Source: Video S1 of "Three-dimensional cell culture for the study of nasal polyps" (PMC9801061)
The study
The authors take nasal polyp tissue removed at surgery from patients with chronic rhinosinusitis with nasal polyps. They grow the cells either as a monolayer spreading from tissue fragments stuck to a flask (2D), or as spheroids kept from adhering to the dish by liquid overlay (3D), with the 3D cultures followed for 20 days.

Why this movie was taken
It is a collection of live clips from both kinds of culture, joined one after another. Labels in the frame give the culture type ("3D" or "2D"); the opening 3D clip is also marked "Immediately", probably meaning just after the tissue was dissociated. The paper describes phase contrast and bright field imaging on an inverted microscope at 400x; which one was used for each clip is not stated. No fluorescent marker is described for the movies, so brightness and colour do not report a molecule. No drug treatment is described. Frame interval, playback speed and scale are not given.

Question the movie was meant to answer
Is ciliary beating visible in the cells, where, and does it differ between 2D and 3D culture or with time in culture?

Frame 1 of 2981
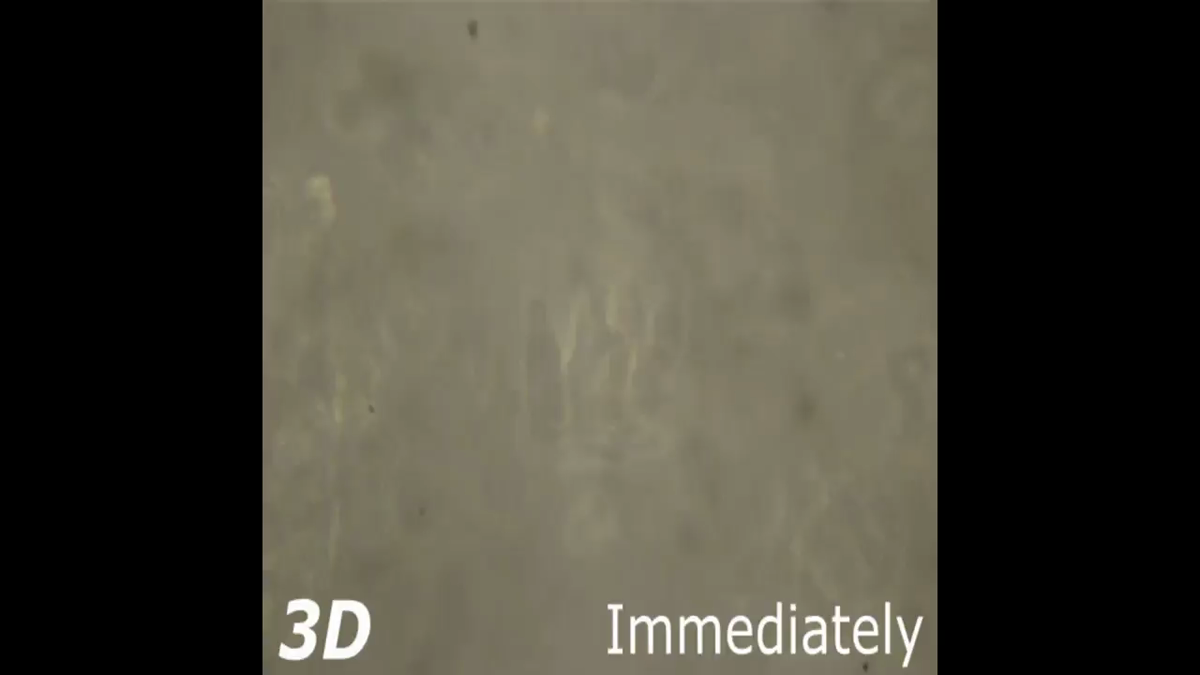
Nasal polyp tissue is inflamed, swollen mucosa covered by a respiratory epithelium: basal cells that renew it, goblet cells that secrete mucus, and ciliated cells whose apical surfaces each carry a couple of hundred motile cilia. In airway epithelium generally, ATP-driven dynein arms slide the microtubule doublets of each cilium to bend it, roughly ten times a second, and coordinated beating pushes mucus along. Beating therefore reports that a cell is alive, supplied with energy and still differentiated. The experiment asks whether that activity survives when cells spread from a fragment onto plastic (2D), where airway cells often flatten and lose cilia, or stay unattached and keep contacts with one another (3D).

This opening clip, marked "Immediately", probably shows freshly dissociated material before any spheroid has formed. No compact aggregate or ciliated border can be made out; there are only faint elongated strands, a few refractile patches and defocused shadows. The strands could be mucus, matrix fibres or pieces of tissue, and the rounded shadows could be loose cells lying at other depths, but the weak contrast and poor focus prevent identification. A single still cannot show beating, so ciliary function remains open; rapid, repeated flicker confined to a cell edge would be the evidence to look for.

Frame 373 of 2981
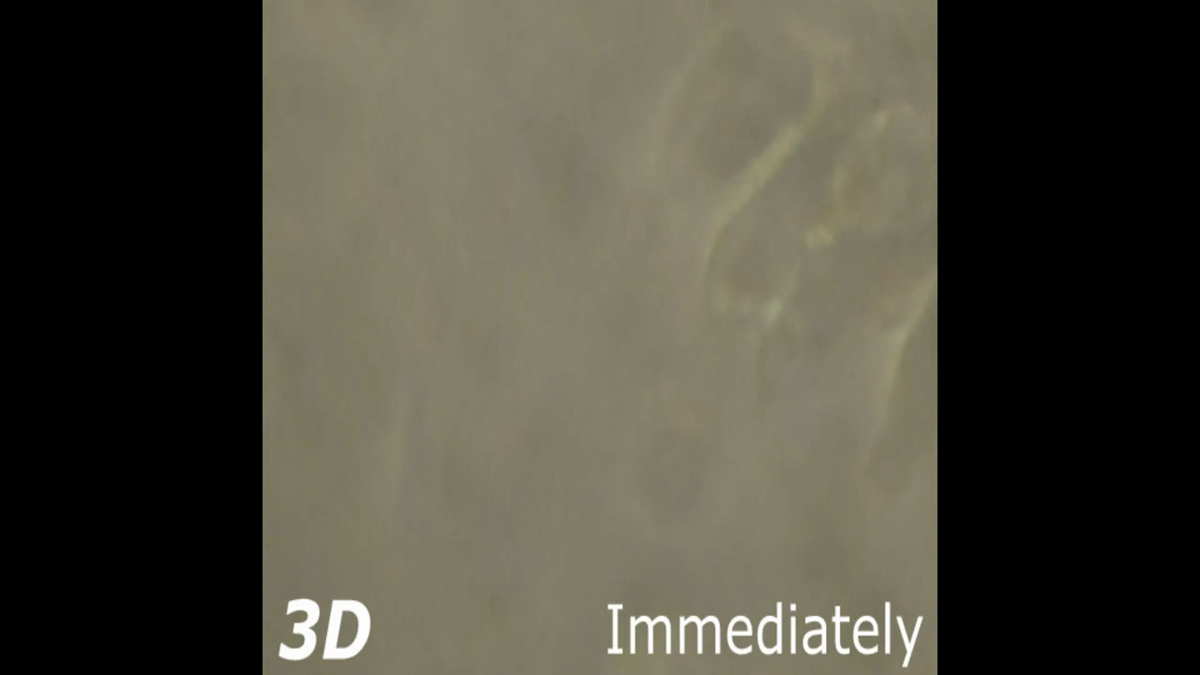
A small, unattached group of cells is spinning steadily in the medium. Its bright internal borders, which are boundaries between elongated cells pressed side by side, swing from upright through oblique to roughly level and back to upright, always clockwise. A half turn takes about 190 frames, and rather more than half a turn is completed by now. The group also travels across the field while a ring-like body beside it stays put, so neither a moving dish nor refocusing can explain the turning.

Outward-facing cilia are the likely motor: their strokes push fluid, and with no attachment the reaction turns the cells. Healthy nasal explant spheroids are known to spin about their own axis in this way (PMC5364668). The steady direction and speed favour such a built-in drive over a passing current, but no ciliary fringe is distinguishable and a local vortex is not excluded. If cilia are the motor, they and their energy supply survived dissociation, as did some cell–cell contacts.

The later apparent enlargement is a magnified replay that then runs on, not growth.

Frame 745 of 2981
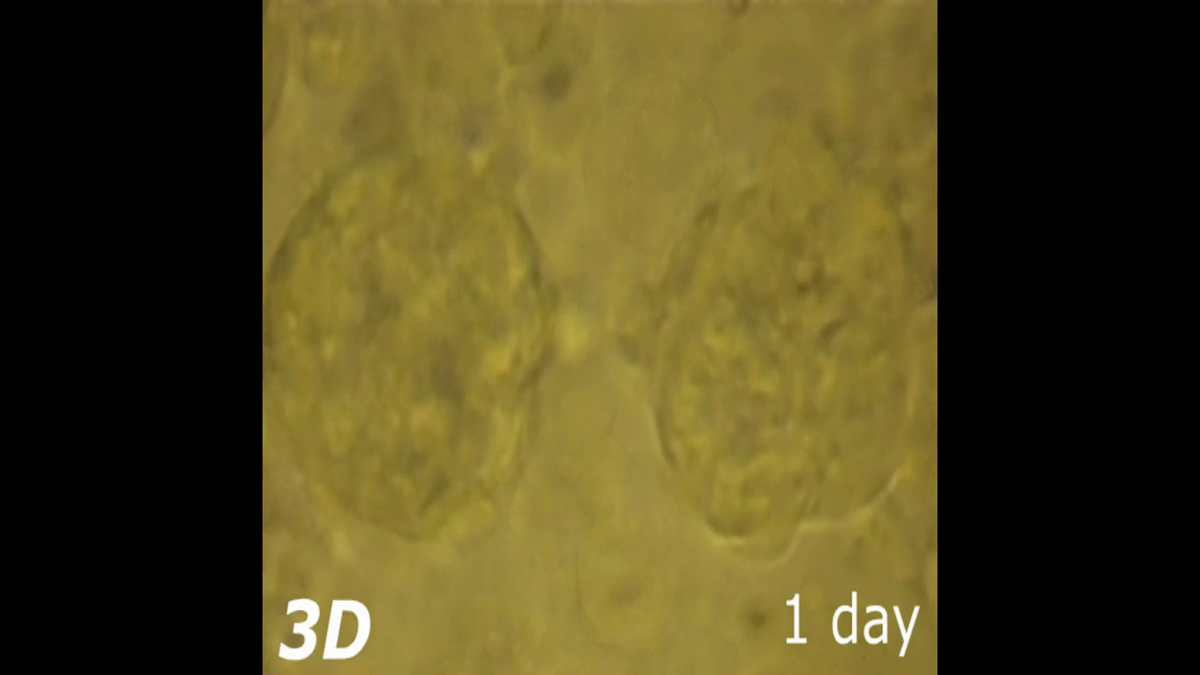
The fresh cell group goes on spinning: its borders pass from oblique to level to upright again, clockwise at the same pace, completing about a full turn over the magnified clip before it ends. Such regular turning through a whole revolution strengthens the case for outward-facing cilia as the motor.

By day 1 the unattached cells are present as compact, rounded aggregates among many loose cells. Without a surface to grip, epithelial cells generally hold on to one another through E-cadherin junctions, and cortical actomyosin tension then rounds the group. The assembly itself was not filmed, and some aggregates may be dissociated fragments that resealed.

The lobed aggregate does not spin. It lurches abruptly toward its bulged end, then returns within a few tens of frames, while its smooth neighbour and the lower pair hold still. The force is therefore local to it; a burst of ciliary pushing against a tether is possible, as is a tug from attached mucus or a passing local current. Small bodies nearby, possibly red blood cells from the surgery, tumble and drift past stationary larger cells, so some fluid is moving. The final enlargement is magnification, and no beating fringe is resolved.

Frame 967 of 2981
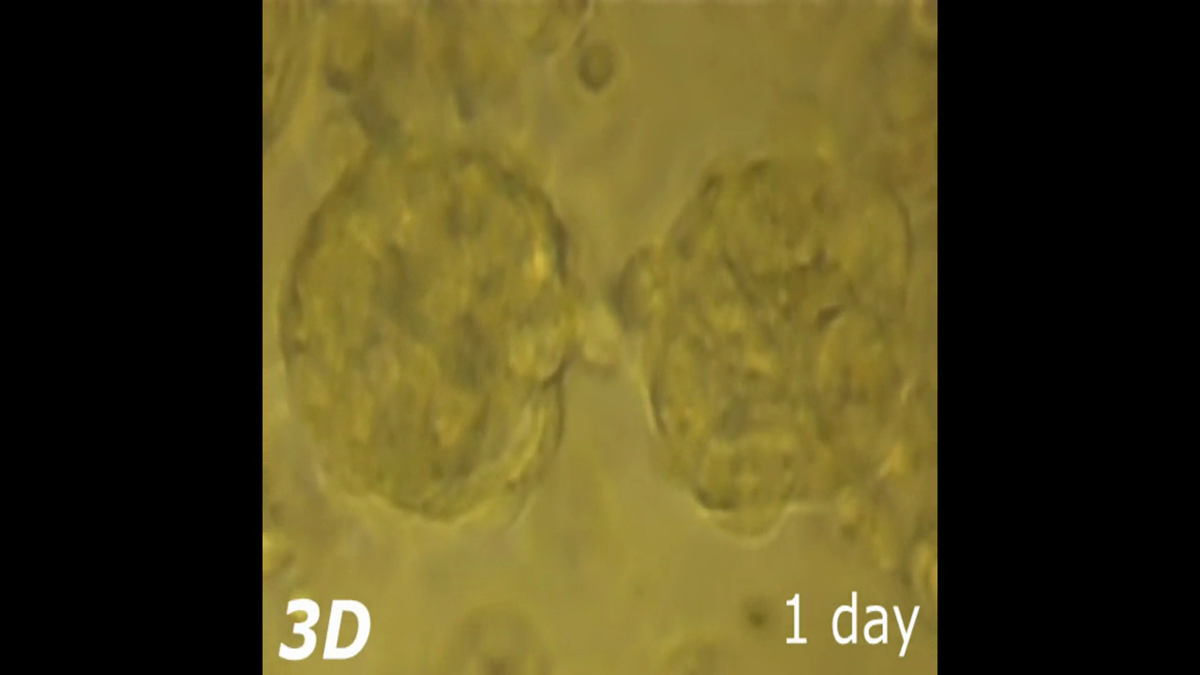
At day 1 the lobed aggregate jerks and recovers instead of spinning. It lurches toward its bulged end by about a tenth of its own length, tips a few degrees and slides back over some 30 frames; later it makes a second lurch about half as large. The first is a magnified replay of the one already described, but the second is new. The smooth aggregate and the bright body in the gap do not share the jumps, so movement of the whole dish cannot be the cause. Each return to nearly the same pose suggests an elastic tether, perhaps mucus or neighbouring material. Intermittent ciliary pushing could load it, but so could local fluid pulses, and no fringe is resolved to decide.

A small rounded body at the lobed aggregate's margin becomes distinct and changes appearance while staying beside it; it could be an attached cell, a bleb or trapped debris coming in and out of focus. Independently, the smooth aggregate drifts slowly toward its neighbour, narrowing the gap late in the clip. Unattached spheroids often fuse after touching, but no contact or fusion is seen here.

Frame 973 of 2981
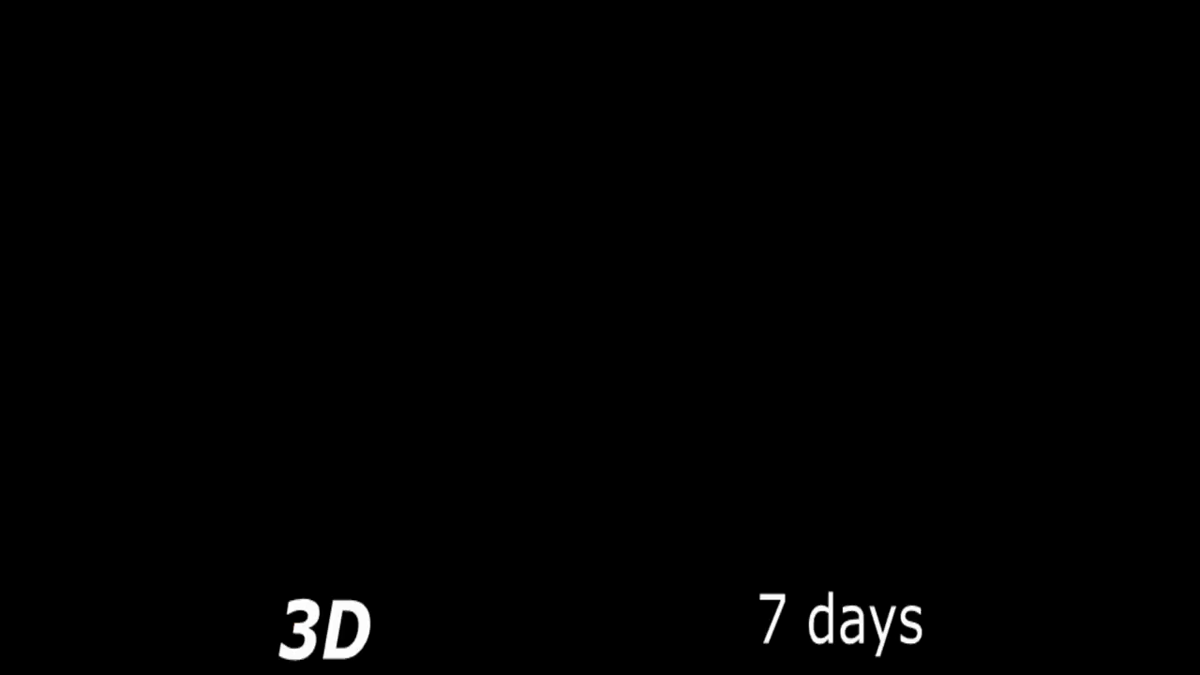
No cells are visible here: the day 1 footage ends and a blank card introduces the 3D culture at 7 days, so about six days of biology go unfilmed. The day 1 question stays open, since neither the gap between the two aggregates closing nor a beating fringe was seen before the cut, and whatever appears next may not be the same aggregates.

In other unattached airway cultures, a week is long enough for aggregates to compact, seal their surface with junctions, fuse with neighbours and shed dead cells. Existing ciliated cells may survive that long, whereas making new ones from basal cells usually takes longer, often two weeks or more. Beating at day 7 would therefore more likely mean that cilia from the original polyp were preserved, probably helped by retained cell–cell contacts and polarity, than that new ones were made.

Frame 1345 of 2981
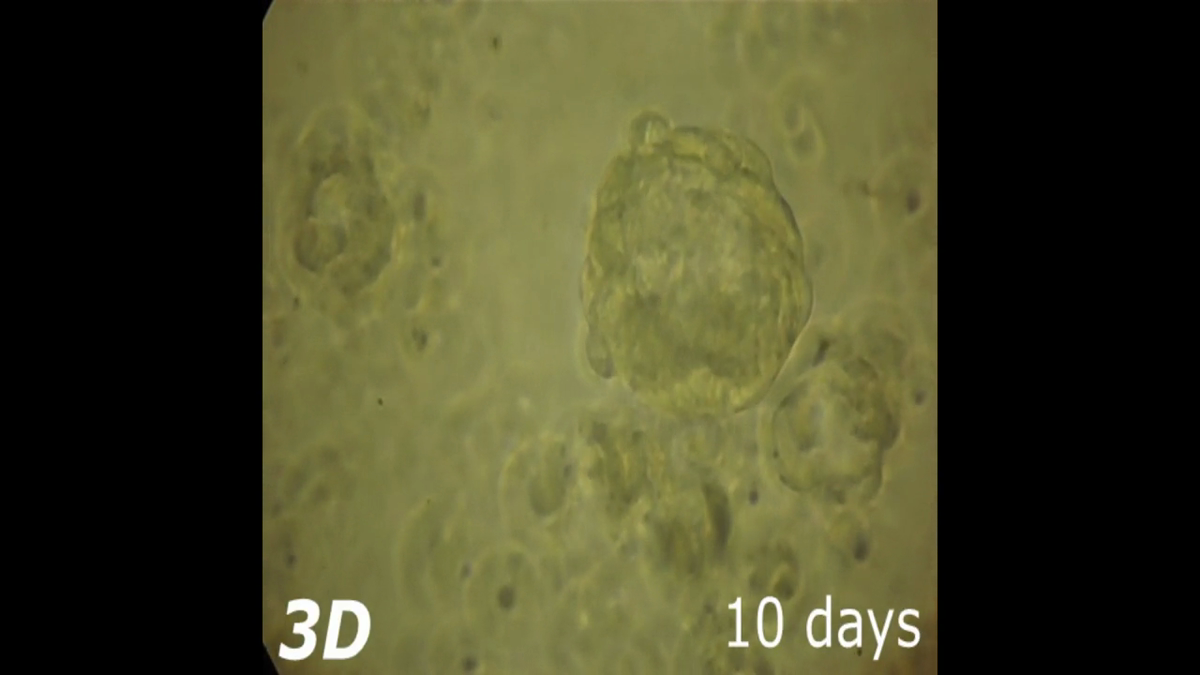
At 7 days the compact aggregate spins continuously, making about two full turns, one every 115 frames or so. Its pointed projection sweeps clockwise across the clearly visible end, is lost in the blurred far half, and returns on schedule; the surface texture streams round the whole circumference in the same direction. Neighbouring material stays still, so neither focus nor dish movement accounts for it. Healthy nasal explant spheroids are known to spin about their own axis through ciliary movement, especially large ones (PMC5364668). Outward-facing, beating cilia are therefore the probable motor, and their coordination must be good enough to leave a net torque. Individual strokes are not resolved, and the pale line outside the margin may be only an optical halo.

The 10-day clip then replaces it; the brief overlap of two spheroids is an editing dissolve, not fusion. This spheroid remains a cohesive mass, with rounded cells or blebs bulging from its margin, one staying near the same pole, so it is not spinning as the day 7 aggregate did. Its smaller neighbour encloses a paler centre, possibly a fluid-filled lumen. Surrounding cells and debris blur at the same time as both, so refocusing explains their changing texture.

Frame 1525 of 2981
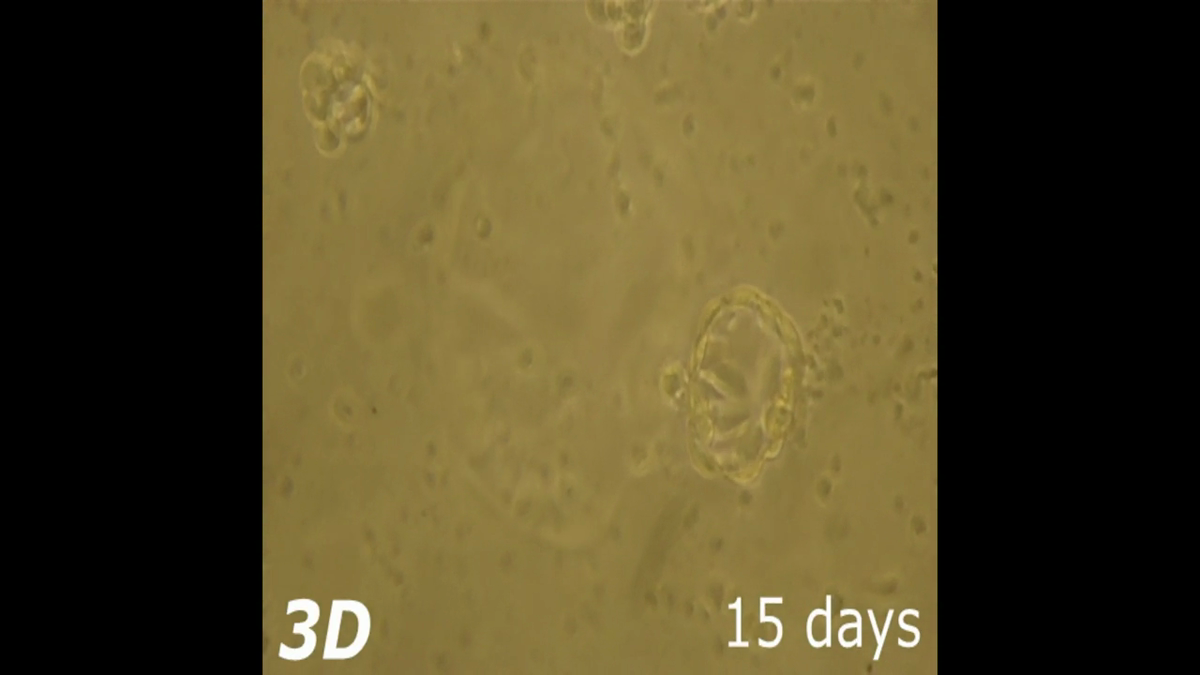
By day 15 a rounded group has become a hollow cyst: a thin cellular wall encloses a clear space, probably fluid. In other airway spheroids, cells polarise, secrete ions into an internal space and draw water after them, while junctions seal it; dying core cells can also leave a cavity. The hollowing itself was not filmed, and this need not be the solid spheroid seen at day 10.

Which way its cilia would face is open. If apical surfaces line the lumen, cilia would stir its contents without propelling the cyst, which would fit the absence of spinning. But nasal explant spheroids also enclose fluid with ciliated surfaces facing outward, and some beat without rotating (PMC5364668). The streaks crossing the lumen look too long for cilia and hardly move once in focus, so mucus strands or wall folds are likelier. No beating is seen here.

In the remaining day 10 footage, the spheroid turns clockwise by only several degrees, carrying its polar bulge with it, while neighbouring cells and debris sharpen together as the focus returns. That slow turn is far from the full revolutions seen at day 7; weak or poorly coordinated cilia, or a local current, could cause it.

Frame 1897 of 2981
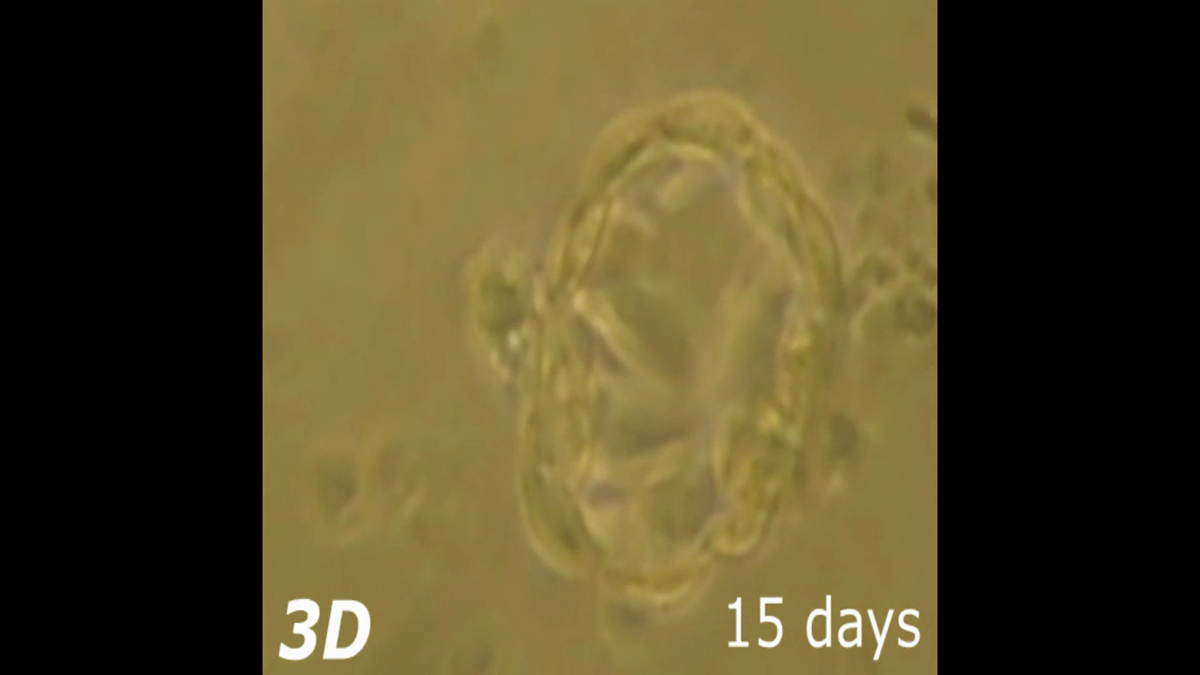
The hollow cyst keeps its form while drifting as a unit, so its wall is behaving as one mechanically coupled cell layer. Relative to debris on the attached cell's side, which stays put, the cyst moves a little over a quarter of its own width away, carrying the attached cell and the debris beside the opposite wall, and turns clockwise by about six degrees. Moving the dish would shift everything, so a local current, or mucus linking that debris to the cyst, is likelier. Weak outward-facing cilia could add to the turn, but it is far too slight and slow to demonstrate them, and no rhythmic flicker stands out in the wall.

The wall has long, thin segments and a thicker, multicellular patch, suggesting flattened cells next to taller or stacked ones. In epithelial cysts generally, luminal pressure can stretch cells thin; flattening may also mean lost ciliated shape. The luminal streaks stay anchored, favouring folds or out-of-focus wall over freely stirred mucus. The attached cell turns irregular, then round again, then irregular, so refocusing explains that better than blebbing. The enlargement is magnification, not swelling.

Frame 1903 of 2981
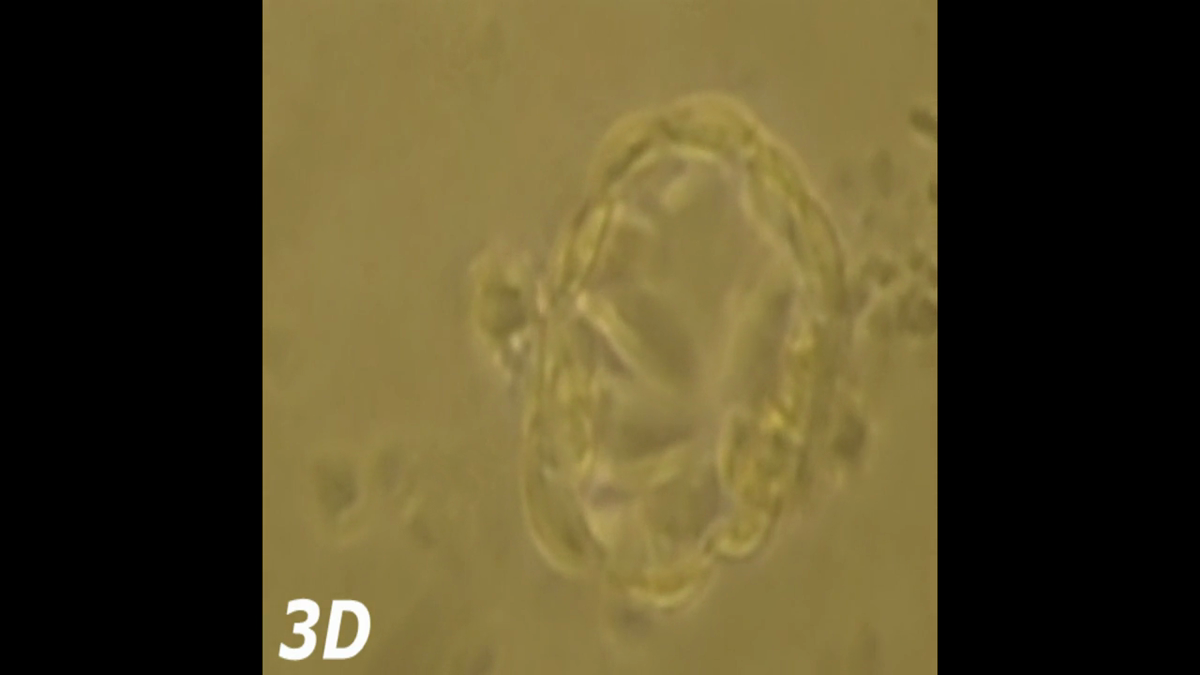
The cyst does not visibly change over these few frames: its thin wall, the thicker multicellular patch, the luminal streaks and the attached cell all keep their form and relative positions. The day label has gone, but this is still the same cyst, so it marks no new stage of culture. The small body beside the thicker patch looks darker and sits slightly farther from the wall, but a shift this small could be local fluid jostle or focus, and is not evidence of a ciliary current.

If playback is close to real time, so short a stretch would cover only a couple of strokes at typical airway beat rates. Even so, no fringe or flicker confined to the wall's inner or outer face stands out. Stationary luminal streaks again favour folds or out-of-focus wall over freely stirred mucus. Whether this wall still carries motile cilia remains open.

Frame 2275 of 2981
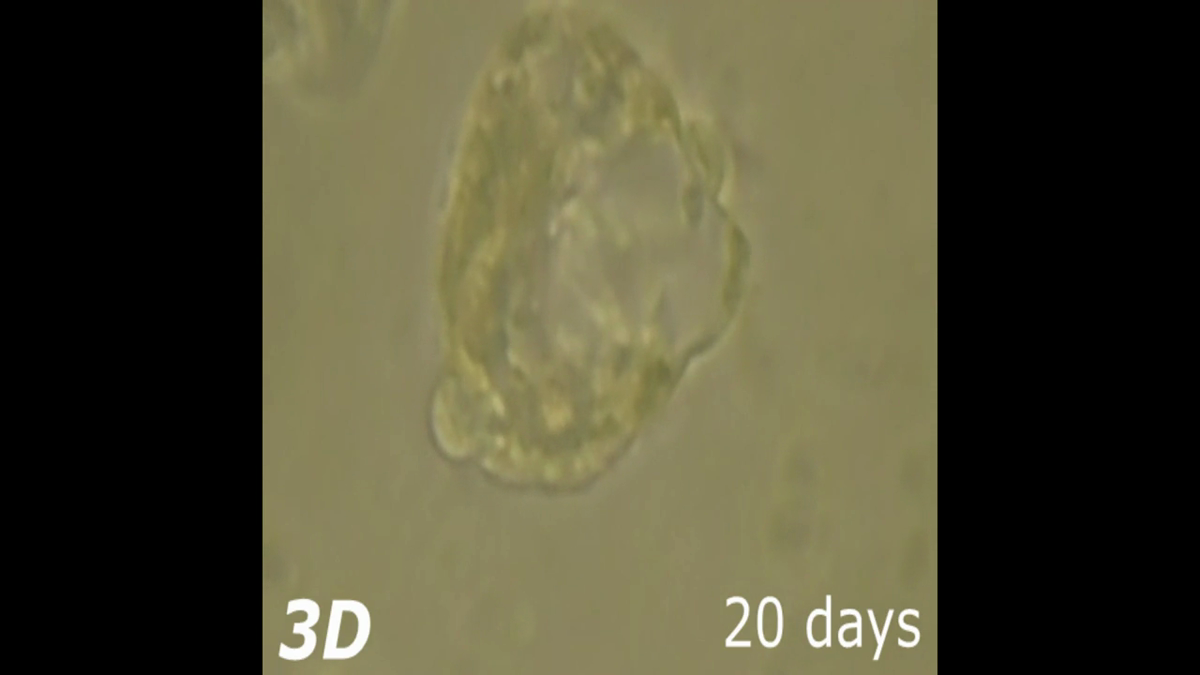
At 20 days, unattached cells still hold together as several aggregates. One has become a lopsided cyst: tall or stacked, granular cells form one side, while thin, flattened cells close the other around a clear, probably fluid-filled space. Junctions have probably kept the wall sealed, although its cavity could be remodelled dead core and it need not be the day 15 cyst. The apparent growth and overlap are a dissolve to a magnified view, not enlargement or fusion.

Once in focus, the cyst turns slowly and steadily counterclockwise, by about nine degrees, so its thin wall moves toward the tapered pole faster than the granular side does. A dark body beside the thin wall slides the opposite way, toward the rounded pole. Cilia on the outer surface could produce this pairing, driving fluid one way while the reaction turns the cyst the other, but a local current could too. Debris beyond the cyst drifts slightly as well, so part of the shift is shared by the field; the turn is not. The motion is much slower, frame for frame, than the spinning at day 7, attached cells keep their places, and no beating fringe is resolved.

